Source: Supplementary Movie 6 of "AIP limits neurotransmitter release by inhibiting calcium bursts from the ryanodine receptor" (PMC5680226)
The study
The authors study AIPR-1, the worm ortholog of human AIP (aryl hydrocarbon receptor-interacting protein), and ask what it does in neurotransmitter release and whether it works through particular calcium channels, using genetics, electrophysiology, imaging and behaviour.

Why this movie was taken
It is one of six thrashing movies, one per genotype (wild type, aipr-1, ryr-1, unc-2 and two double mutants). This one is the double mutant aipr-1(zw86) unc-2(e55); zw86 is a splice-site mutation, and e55 is a loss-of-function mutation in the presynaptic voltage-gated calcium channel UNC-2. A single young adult hermaphrodite is in about 60 µl of M9 buffer on an unseeded agar plate, filmed after 1 min of recovery. Single greyscale view through a stereomicroscope, no fluorescent marker. A motorised stage automatically keeps the worm near the centre, so the background can shift. Recording was at 15 frames per second for 1 min; the file has 150 frames, and which part of the recording they cover is not stated. No scale bar or clock.

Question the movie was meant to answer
How does a worm carrying both mutations move in liquid, and how often does its head bend to one side (one bend counts as one thrash)?

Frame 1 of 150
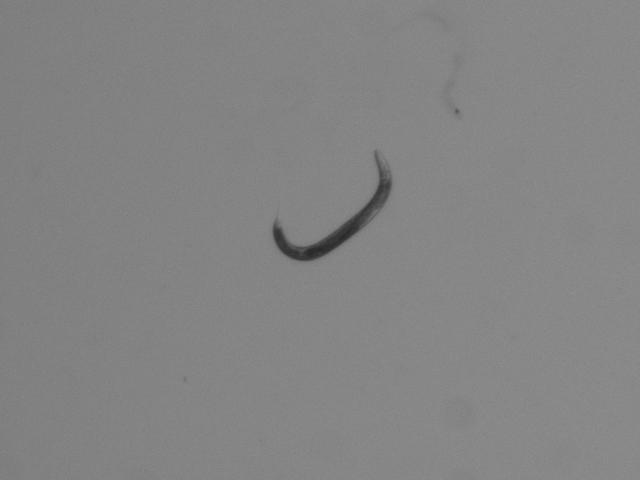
This adult worm swims by alternately contracting its dorsal and ventral body-wall muscles, with cholinergic motor neurons exciting one side while GABAergic neurons relax the other. In wild type, other work shows this produces roughly two C-shaped bends per second in liquid. Each contraction depends on presynaptic calcium triggering vesicle fusion at neuromuscular junctions. UNC-2 carries much of that calcium in from outside, and ryanodine receptors can add calcium from internal stores.

This animal lacks normal UNC-2 function and also carries the aipr-1 splice-site mutation, so the movie tests whether altering AIPR-1 still changes motor output when this entry route is impaired. The thrash rate reads out the whole circuit, though, and cannot by itself locate the defect at the synapse.

The worm now holds a shallow C, with head and tail both curved toward the same side and a nearly straight midbody. The paler, blunter end is probably the head, where the pharynx lies ahead of the dark intestine; the opposite end tapers to a whip-like tail. The muscles along the inner side are therefore probably shorter at both ends, so the worm can adopt a bent posture. One frame cannot distinguish an active thrash from a held or passive bend.

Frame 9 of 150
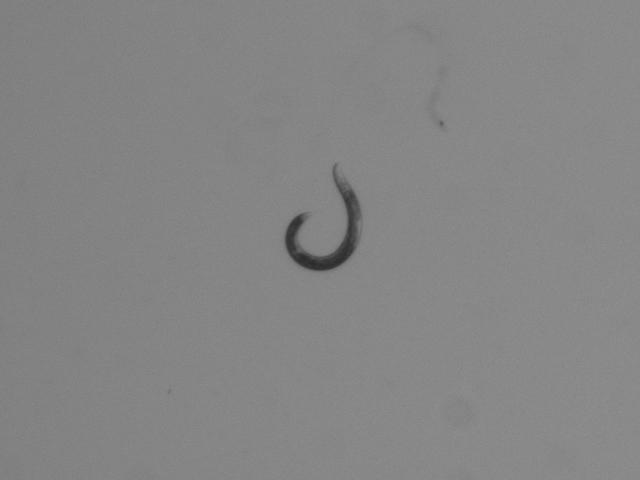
The worm's motor circuit is actively alternating muscle contraction in the anterior body, so the opening posture was part of a thrash, not a held bend. The head flexes deep into the C, swings across to the opposite side so the body forms an S, then returns to the C and begins opening outward again. That is one full head cycle in about six frames, or roughly 0.4 s if the file keeps the 15 frames per second, though one cycle is too little to give a rate.

The tail half behaves differently: it stays curved toward the same side throughout, loosening slightly and then curling tighter. The opposite bend therefore reaches the midbody without reversing the tail. Uneven posterior drive or a brief turn could explain this.

Release at neuromuscular junctions is evidently enough for fast alternation despite the unc-2 mutation. Other calcium sources, such as EGL-19 channels or internal stores, probably help, but the movie cannot show which.

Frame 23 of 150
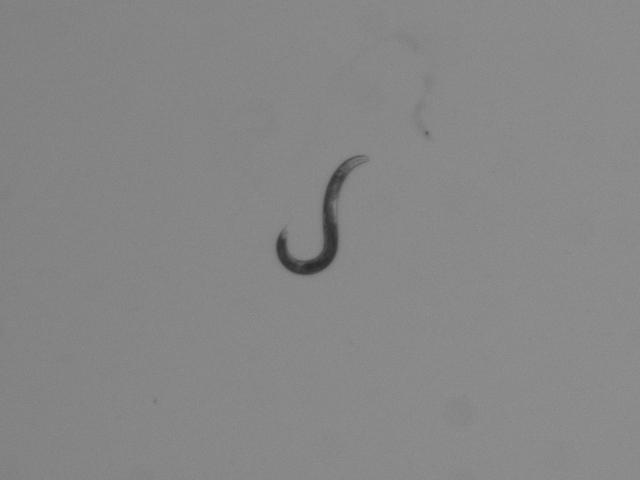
The motor circuit is sustaining a regular rhythm. The worm completes two more full head cycles, from C to S and back, and is partway into a third, at about six to seven frames each. If the file keeps 15 frames per second, that is just over two thrashes per second, close to the wild-type rate quoted earlier. In other work unc-2 mutants are sluggish, so the aipr-1 mutation may be offsetting the lost calcium entry, but only the unc-2 single mutant filmed the same way could test that.

Each bend starts at the head and spreads backward: the head has already reversed while the midbody is still straight or curved the old way. In other work, stretch-sensitive B-type motor neurons pass bends along the body this way during forward movement.

The tail half only loosens and retightens on one side in every cycle, so a brief turn now seems less likely than a persistent posterior bias.

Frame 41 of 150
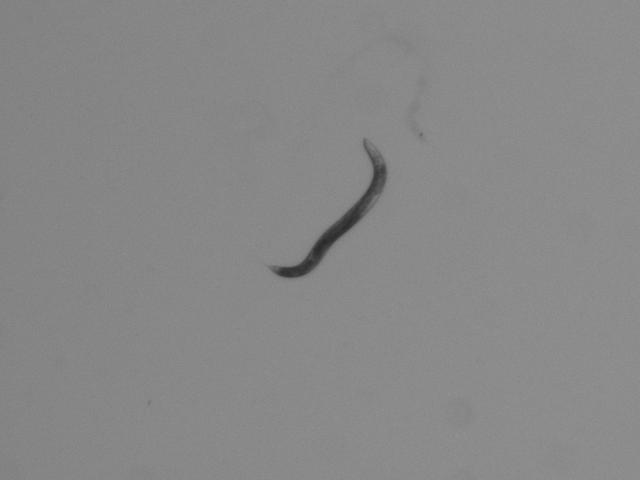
The worm's motor circuit keeps up its fast alternation through two more head cycles of about six frames each, with bends slightly shallower than before, then lengthens a stroke. The tail half curls tightly, and the head swings to the opposite side and stays there for about four frames instead of about three. That bend is hardly deeper at the neck than earlier ones, but it becomes stronger and moves further behind the neck before the head reverses again. The rate is still roughly two thrashes per second if the file keeps 15 frames per second.

As the long bend moves back, the posterior hook opens, leaving only the tail end curved, while the posterior midbody straightens and just begins to curve the opposite way. The posterior bias I called persistent is therefore at least partly relieved. A longer stroke may give the bend time to pass backward before the next one arrives, or the worm may be leaving a turn. Thrash counts would miss how far each bend travels, so normal frequency would not prove normal transmission.

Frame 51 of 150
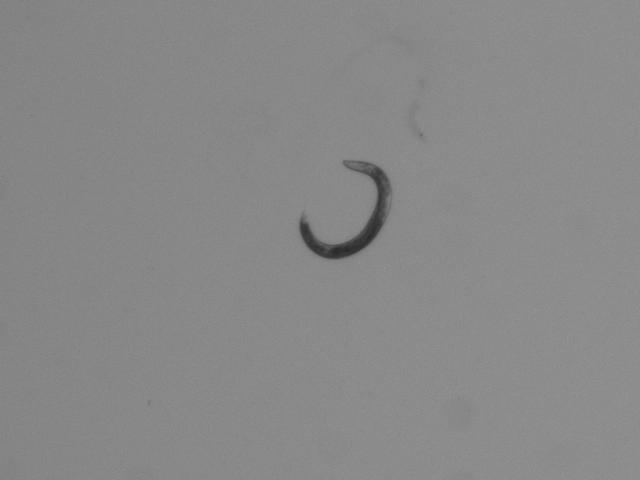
The motor circuit slows and makes its bends larger, taking nine to ten frames for a head cycle instead of six, or roughly 0.6 s if the file keeps 15 frames per second. At first the opposite bend reaches the posterior midbody, which briefly curves that way ahead of a still C-curved tail end, so three alternating curves share the body. The C-side bend then moves from the neck to the midbody, and behind it the tail straightens almost fully. Posterior muscles can thus release their bias, though the tail end never clearly reverses.

The head then swings to the opposite side and stays there for about five frames, longer than in the fast cycles, holding the body in a deep S. Meanwhile the old C-side bend reaches the tail half and curls it again. When the head sweeps back, the neck and midbody flip to the C side within about a frame and join that curved tail, so the worm closes into a deep C. Retained posterior contraction therefore supplies part of the C, and only the front half switches sides. Longer excitation on one side, or delayed inhibition, could explain the pause, but so could a normal steering change.

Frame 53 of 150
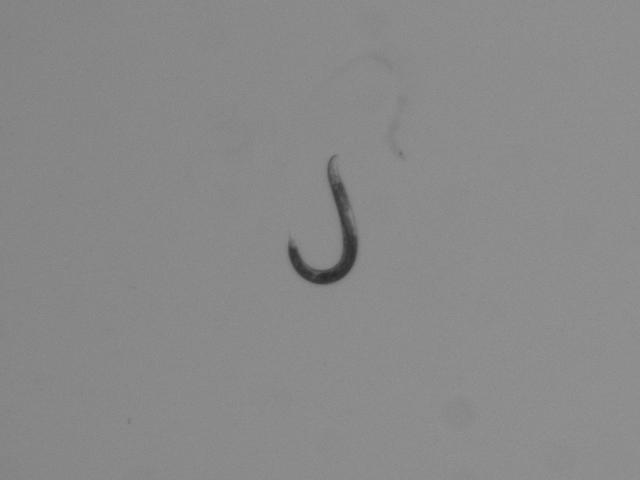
The motor circuit drives the deep C to its peak and then ends it from the front. Muscles on the inner side first shorten further, bringing head and tail close enough to make the body nearly a ring. Within the next frame, about 0.07 s if the file keeps 15 frames per second with none skipped, the neck straightens and the head tip already flexes to the opposite side, while the posterior half keeps its hook.

The anterior body lets go first, as expected if each new bend starts at the head. In other work, cholinergic SMD head motor neurons promote head bending, and GABAergic RME neurons limit its depth (PMC4854516), so they probably contribute here. This prompt reversal argues against a lasting delay in inhibition in the head, though elastic recoil of the bent cuticle may also help the body open.

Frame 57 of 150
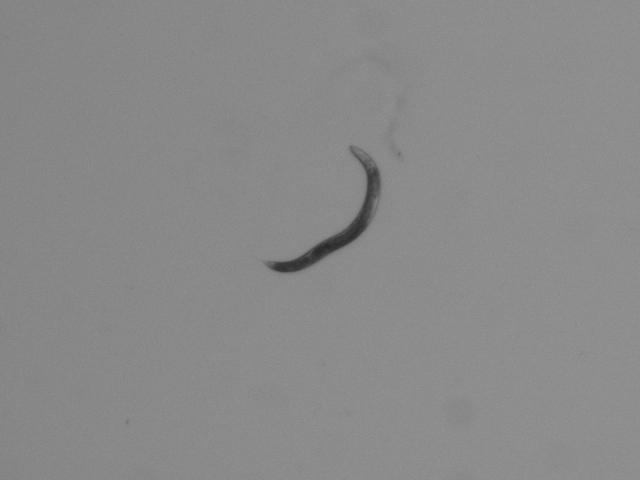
The motor circuit returns to its faster rhythm and sends an opposite bend well down the body. The anterior muscles deepen that bend for two frames while the tail hook loosens. The body then passes through an almost straight posture, and the head flexes back to the original side, forming a new anterior C. From the last deep C, the head is on course to complete a cycle in about six frames, so the slower, larger cycle before it looks more like normal variation than progressive fatigue.

The opposite bend weakens as it travels: behind the new C it persists only as a slight reverse curve, and the tail end keeps its old curvature. Posterior motor neurons therefore probably receive or convert the bend signal less effectively, although a steering bias remains possible. Head muscles switch sides within about two frames, so excitation and relaxation there remain well timed despite both mutations. That fits adequate transmission, but cannot show whether release per impulse is normal.

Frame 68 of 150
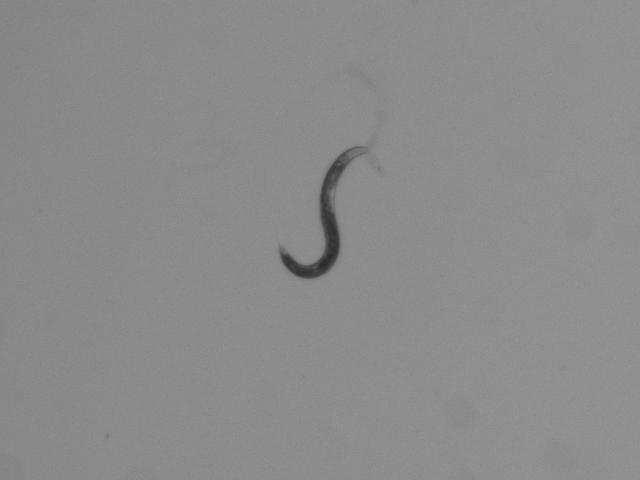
The motor circuit keeps alternating, but only one side's bend clearly travels the length of the body. The C-side bend passes from the neck to the midbody and then the tail half, which straightens and then curls progressively. The opposite bend starts strongly at the head and moves just behind the neck, then disappears within about two frames as the body closes into another near-ring. The head has now reversed to form an S again, about seven frames after the previous S, or roughly 0.5 s at 15 frames per second.

My suggestion of generally weak posterior coupling therefore needs narrowing: the posterior circuit carries C-side bends well and mainly loses the opposite ones. Unequal drive or inhibition between dorsal and ventral motor neurons could cause this, as could a steering command or passive bending from the forceful anterior sweep. Such a side-specific bias is hard to explain by a uniform loss of release, and the rate remains near two thrashes per second.

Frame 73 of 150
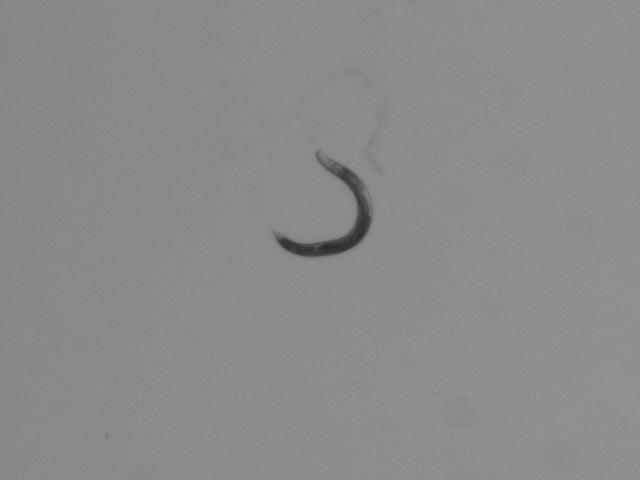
The motor circuit nearly completes another fast cycle, with the head leading each reversal. The opposite bend first deepens and moves back behind the neck, pushing the old C-side bend toward the tail end. The head tip then flips back to the C side while the anterior body still holds the opposite bend. One frame later the midbody is nearly straight, and the new C-side bend moves from neck to midbody. The neck is already straightening, so the head should return to S in about six or seven frames overall, again near two thrashes per second at 15 frames per second.

The opposite bend again fades around the midbody, supporting the side-specific bias. But the tail hook does shrink as that bend advances, so posterior muscles partly relax on time. The next C-side bend may simply arrive before the opposite one can reverse the tail, so rapid head alternation, besides weak posterior drive on one side, could contribute.

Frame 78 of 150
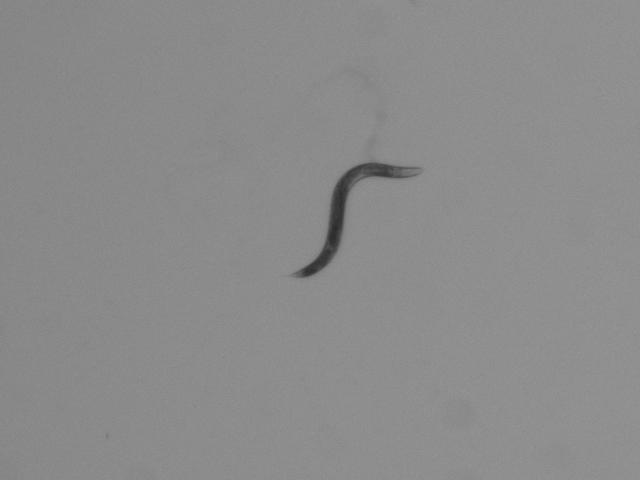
The motor circuit completes the predicted cycle, about seven frames from S to S, and then holds the opposite bend longer than in the fast cycles. The head tip crosses first, the neck follows, and the bend deepens over three to four frames while moving behind the neck. By the end the head is straightening, with its tip just starting back toward the C side, so the opposite half of the cycle alone takes about five frames, or 0.3 s if the file keeps 15 frames per second.

As that bend moves back, the C-side bend is displaced toward the tail: the midbody straightens and the tail hook unrolls to a slight curve. This supports my suggestion that rapid head reversals normally cut the opposite bend short, since posterior muscles relax further when the head waits. The tail has not reversed, however, so weaker posterior drive on that side remains possible. Deep, sustained contraction here also argues against severely depleted transmission in the anterior body.

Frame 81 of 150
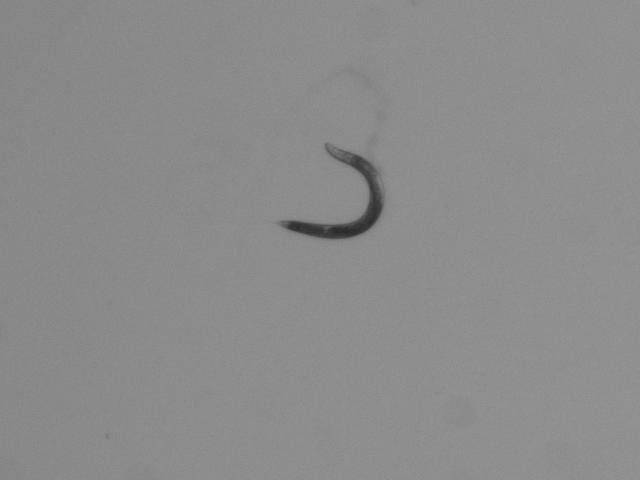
The motor circuit ends the long opposite bend with a fast contraction on the C side, again starting at the head. The head tip flexes first while the neck still holds the opposite bend. The neck then bends to the C side as the body behind it straightens, and one frame later the deepest curvature is at the midbody. The head tip is already curling back toward the opposite side, so with the five-frame hold this cycle takes about eight frames, or just over 0.5 s at 15 frames per second.

The neck bends no further in this stroke than in ordinary ones, so the held opposite bend has not produced an unusually strong contraction. What the long hold does change is the back of the body: the tail hook flattens almost completely without clearly reversing, so posterior muscles can release their C-side contraction when they have time, although the opposite drive still looks weak there. The fast, ordered handover suggests that excitation and relaxation remain well coordinated in this double mutant.

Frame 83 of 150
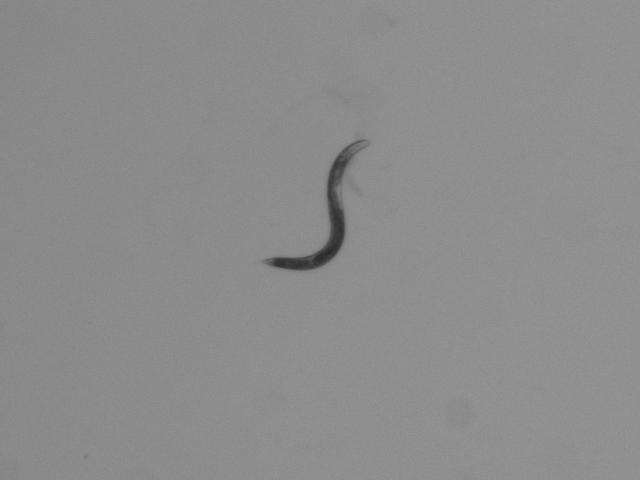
The motor circuit now switches the anterior body to the opposite side while the previous contraction is still moving through the posterior body. The head tip leads, the neck straightens within one frame, and one frame later head and neck hold a clear opposite bend. The C-side bend meanwhile shifts from the midbody into the tail half, leaving the worm in an S. The two halves are thus in opposite phases of one travelling wave, which pushes against the fluid.

The head crosses over about eight frames after its last crossing in this direction, or just over 0.5 s at 15 frames per second, so the cycle is slightly slow but still close to two thrashes per second.

The C stroke ended before head and tail came together, unlike the earlier near-rings. In those, the tail was still hooked when the neck flexed, whereas here it had already straightened. Whether the body closes therefore seems to depend more on retained tail curvature than on how strongly the neck contracts, although the timing of the head reversal also limits each stroke.

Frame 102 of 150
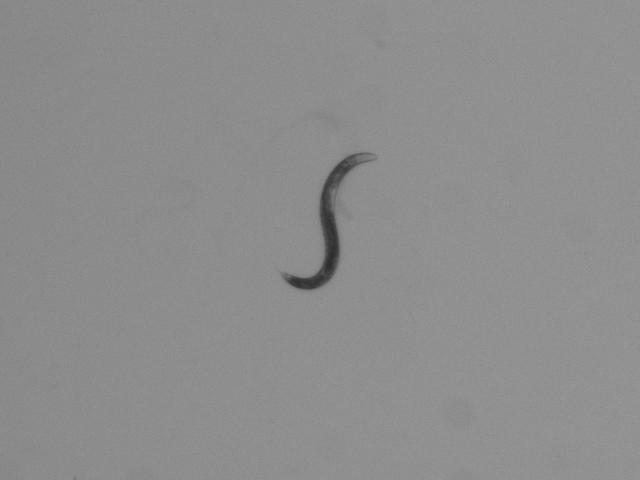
The motor circuit sustains large alternating bends but slows slightly, completing two head cycles from S back to a similar S. They take nine to ten frames each, or 0.6 s and about 1.6 thrashes per second at 15 frames per second, below the earlier fast cycles. In each, the head stays on the opposite side for four to five frames while that bend deepens and moves behind the neck.

The two C strokes differ behind the neck. In the first, the opposite bend has reached the posterior midbody and cancels the curvature there, so the neck bends very deeply while the back of the body stays nearly straight, and head and tail remain about half a body length apart. In the second, the opposite bend fades earlier and the tail half is still hooked, so a slightly weaker neck bend closes the body to a near-ring. A near-ring therefore reports retained posterior contraction more than a stronger stroke.

Three frames after the near-ring, the head and neck hold the opposite bend again, so excitation and relaxation still alternate promptly. Fatigue is possible, but strong bends make modulation of the head rhythm at least as likely. The tail end again never clearly reverses, even in these slower cycles, so rapid head reversals alone probably cannot explain the posterior bias.

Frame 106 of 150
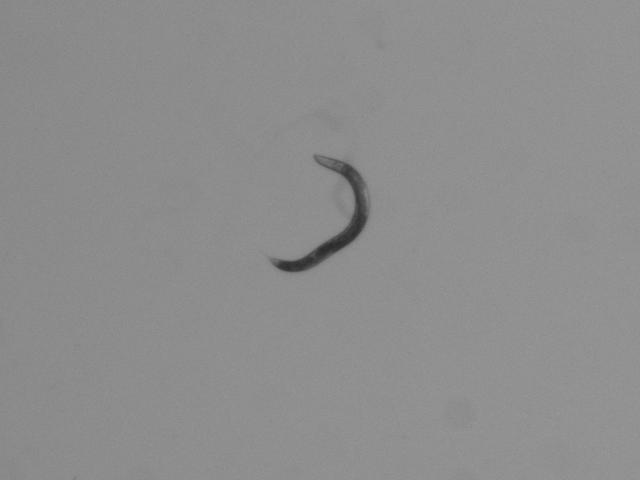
The motor circuit carries out another head-led reversal from the opposite bend to the C side, while the previous bend keeps travelling back. The opposite bend first shifts behind the neck as the tail hook shortens. The head tip then flips within one frame, the neck follows in the next, and by the end the C-side bend covers the neck and anterior midbody. This half-stroke takes about three frames, or 0.2 s if the file keeps 15 frames per second, so the head is not slowing further, which weakens the case for fatigue.

The opposite bend moves from the neck to the posterior midbody in about two frames, becoming weaker on the way, so it is not travelling slowly. It survives there only as a shallow reverse curve, almost flat by the last frame, ahead of a still C-curved tail end. Three alternating curves thus briefly share one body, as they also did near frames 42, 57 and 89, whereas wild-type swimming in other work has a wavelength longer than the body (PMC4277086). Here a standing C-side curve in the tail probably supplies the third bend, because the wave ahead of it passes backward promptly.

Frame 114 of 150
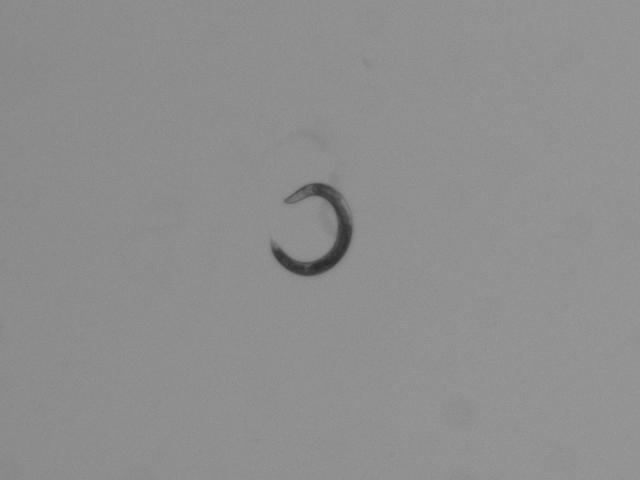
The motor circuit completes another cycle and closes the body into a near-ring. The head crosses from C to the opposite side and holds it for about four frames, that bend deepens behind the neck, and the head tip flips back. From flip to flip takes about seven frames, or 0.5 s if the file keeps 15 frames per second, so the rate is again near two thrashes per second and fatigue looks unlikely.

The tail first unrolls until it is nearly straight, so the posterior muscles again release their C-side contraction almost completely. The old C-side bend then travels down from the midbody and curls the tail half again, and it is still there when a new C-side bend forms at the neck. The midbody between them straightens, losing the opposite bend, then bends to the C side within one frame and joins the two into the ring. The ring is thus two successive C-side bends fused together, without an opposite bend surviving between them. Weak opposite drive behind the midbody, or a steering bias, could explain that loss.

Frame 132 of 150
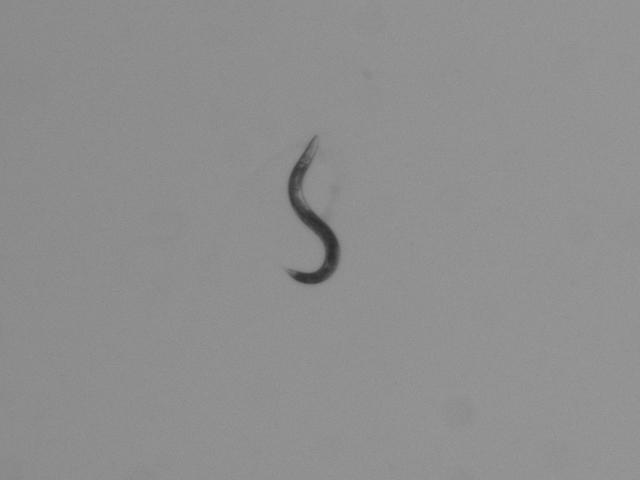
The motor circuit runs through about two and a half more cycles at its faster rhythm. The head and neck leave the near-ring for the opposite bend, flex to the C side, begin to reverse, and return to an almost identical C-side posture six frames later, 0.4 s if the file keeps 15 frames per second. The opposite bend that ends the interval is similar in size, and the cycles average about seven frames. Fast cycles this late argue further against fatigue.

Each C-side bend at the neck reaches the posterior half about two to three frames later, tightening the tail hook just as the head releases or reverses. The hook then shortens before the next bend arrives, so the posterior half follows the head rhythm cycle for cycle. But the offset itself is now growing: the hook is tighter on average in each successive cycle, and the opposite bend fades by the midbody instead of straightening the tail. Over the same cycles the whole body rotates toward the C side, which fits a slow turn. A growing dorsal-ventral imbalance in posterior drive could produce the same posture, and neither reading requires failed rhythmic transmission.

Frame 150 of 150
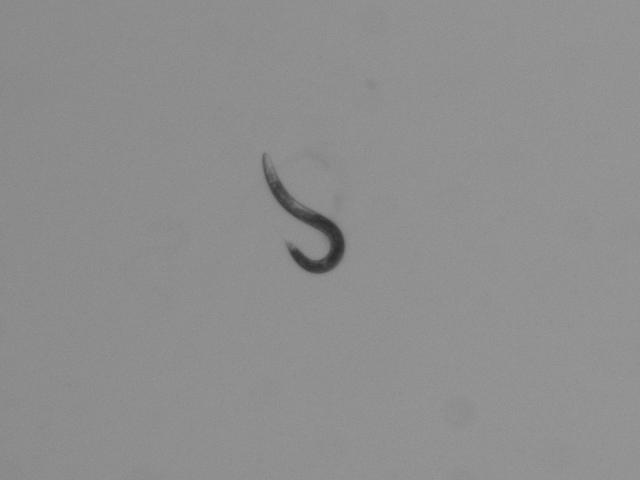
The worm's motor circuit ends the movie in a steady fast rhythm, making nearly three more head cycles. The body alternates between S and near-ring every six to seven frames, just over 0.4 s if the file keeps 15 frames per second, so neuromuscular output shows no sign of fatigue.

The tail hook is now tighter than at any earlier time. It peaks one to two frames after each near-ring, when the head is already straightening, and in each S it loosens only a little without reversing. The body also keeps rotating toward the C side. This again fits rhythmic drive around a C-side offset that has grown, as a turn or a posterior imbalance would produce. The last opposite bend looks shallow only because the head has just crossed over when the movie ends, matching the same moment in the earlier cycles.

Across the movie this double mutant makes 20 full head cycles in about 146 frames, or 2.1 thrashes per second at 15 frames per second, near the wild-type rate quoted earlier. In other work unc-2(e55) worms manage only about five thrashes per minute (PMC7606450), so AIPR-1 loss probably compensates for impaired UNC-2. Internal calcium stores are one possible source, but only recordings of synaptic release could show it.

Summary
The worm swims by contracting dorsal and ventral body-wall muscles in turn. In other work, cholinergic neurons excite one side while GABAergic neurons relax the other, and release depends on presynaptic calcium, much of it entering through UNC-2. Despite both mutations, this animal keeps a head-led rhythm throughout. All times assume the file keeps 15 frames per second with none skipped, making it 10 s long.

Early on (frames 1–34, 0–2.3 s), head cycles take about five and a half to seven frames, or about 0.4 s. Larger, slower cycles of eight to ten frames appear in frames 34–53 and 73–100, with another at 107–115. Fast cycles return after each, and the last 18 frames hold nearly three, so fatigue is unlikely. Bends spread from head to midbody in about two frames. The posterior half tightens and loosens but the tail never clearly reverses, so the body alternates between S shapes and C shapes or near-rings. The tail hook almost opens around frames 80–83 and 110–111, then tightens steadily to the end as the body rotates toward the C side.

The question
This double mutant thrashes vigorously, with deep head bends to both sides. The head completes 20 cycles in about 146 frames, or 2.1 thrashes per second, with single cycles from about 1.5 to 2.8 per second. Frames 9–34 and 115–150 show the fast rhythm, frames 81–100 the slowest stretch, and frames 51 and 102 the C and S.

In the companion movies, one worm each, the wild-type animal also makes 2.1 per second with similar bend depth, whereas the unc-2 animal barely moves, making a single slow head reversal in the whole file. This fits other work, where wild type makes about 125 and unc-2(e55) about 5 thrashes per minute (PMC7606450). The aipr-1 mutation thus appears to restore swimming when UNC-2 is lost. The aipr-1 single mutant makes about 3.8 per second, if filmed at the same rate, while ryr-1 and aipr-1 ryr-1 animals are similarly slow, about 0.6 and 0.8. That pattern suggests AIPR-1 normally restrains release in a way that needs the ryanodine receptor but not UNC-2. One worm per genotype and behaviour alone cannot prove it; counts from many worms and synaptic recordings would.

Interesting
The tail half oscillates around a C-side offset (frames 1, 73, 102 and 150). The wild-type tail swings to both sides about equally, and its posterior swing at three-quarters of body length is more than twice as large. The worm may be steering, since its body turns toward the C side by about 85 degrees, mostly after frame 107. But the wild-type animal turns further without a fixed hook, so unequal dorsal and ventral drive remains possible. I am confident of the offset here, but not of its cause or link to genotype. Tracking curvature in many worms, with the vulva marking ventral, would test this; imaging muscle calcium on both sides would test the drive.

Cycles lengthen as bends grow, then shorten again: longer cycles have deeper opposite-side bends (correlation about 0.8). The wild-type animal also slows during a run of deep bends, so this is probably normal modulation of the head rhythm, not synaptic depression. My confidence is moderate; full recordings would test it.

Near-rings depend on the tail more than on stroke strength. At frame 90 a very deep neck bend leaves the body open because the posterior is nearly straight, while at frame 66 a mild one closes it onto a hooked tail. Three alternating curves also share the body repeatedly (frames 42, 57, 89 and 105), far more often than in the wild-type movie. The wave itself is nearly normal from head to posterior midbody, taking about half a cycle in both animals, so the standing tail curve probably adds the extra bend. My confidence is moderate; measuring phase lag in many worms would test it.

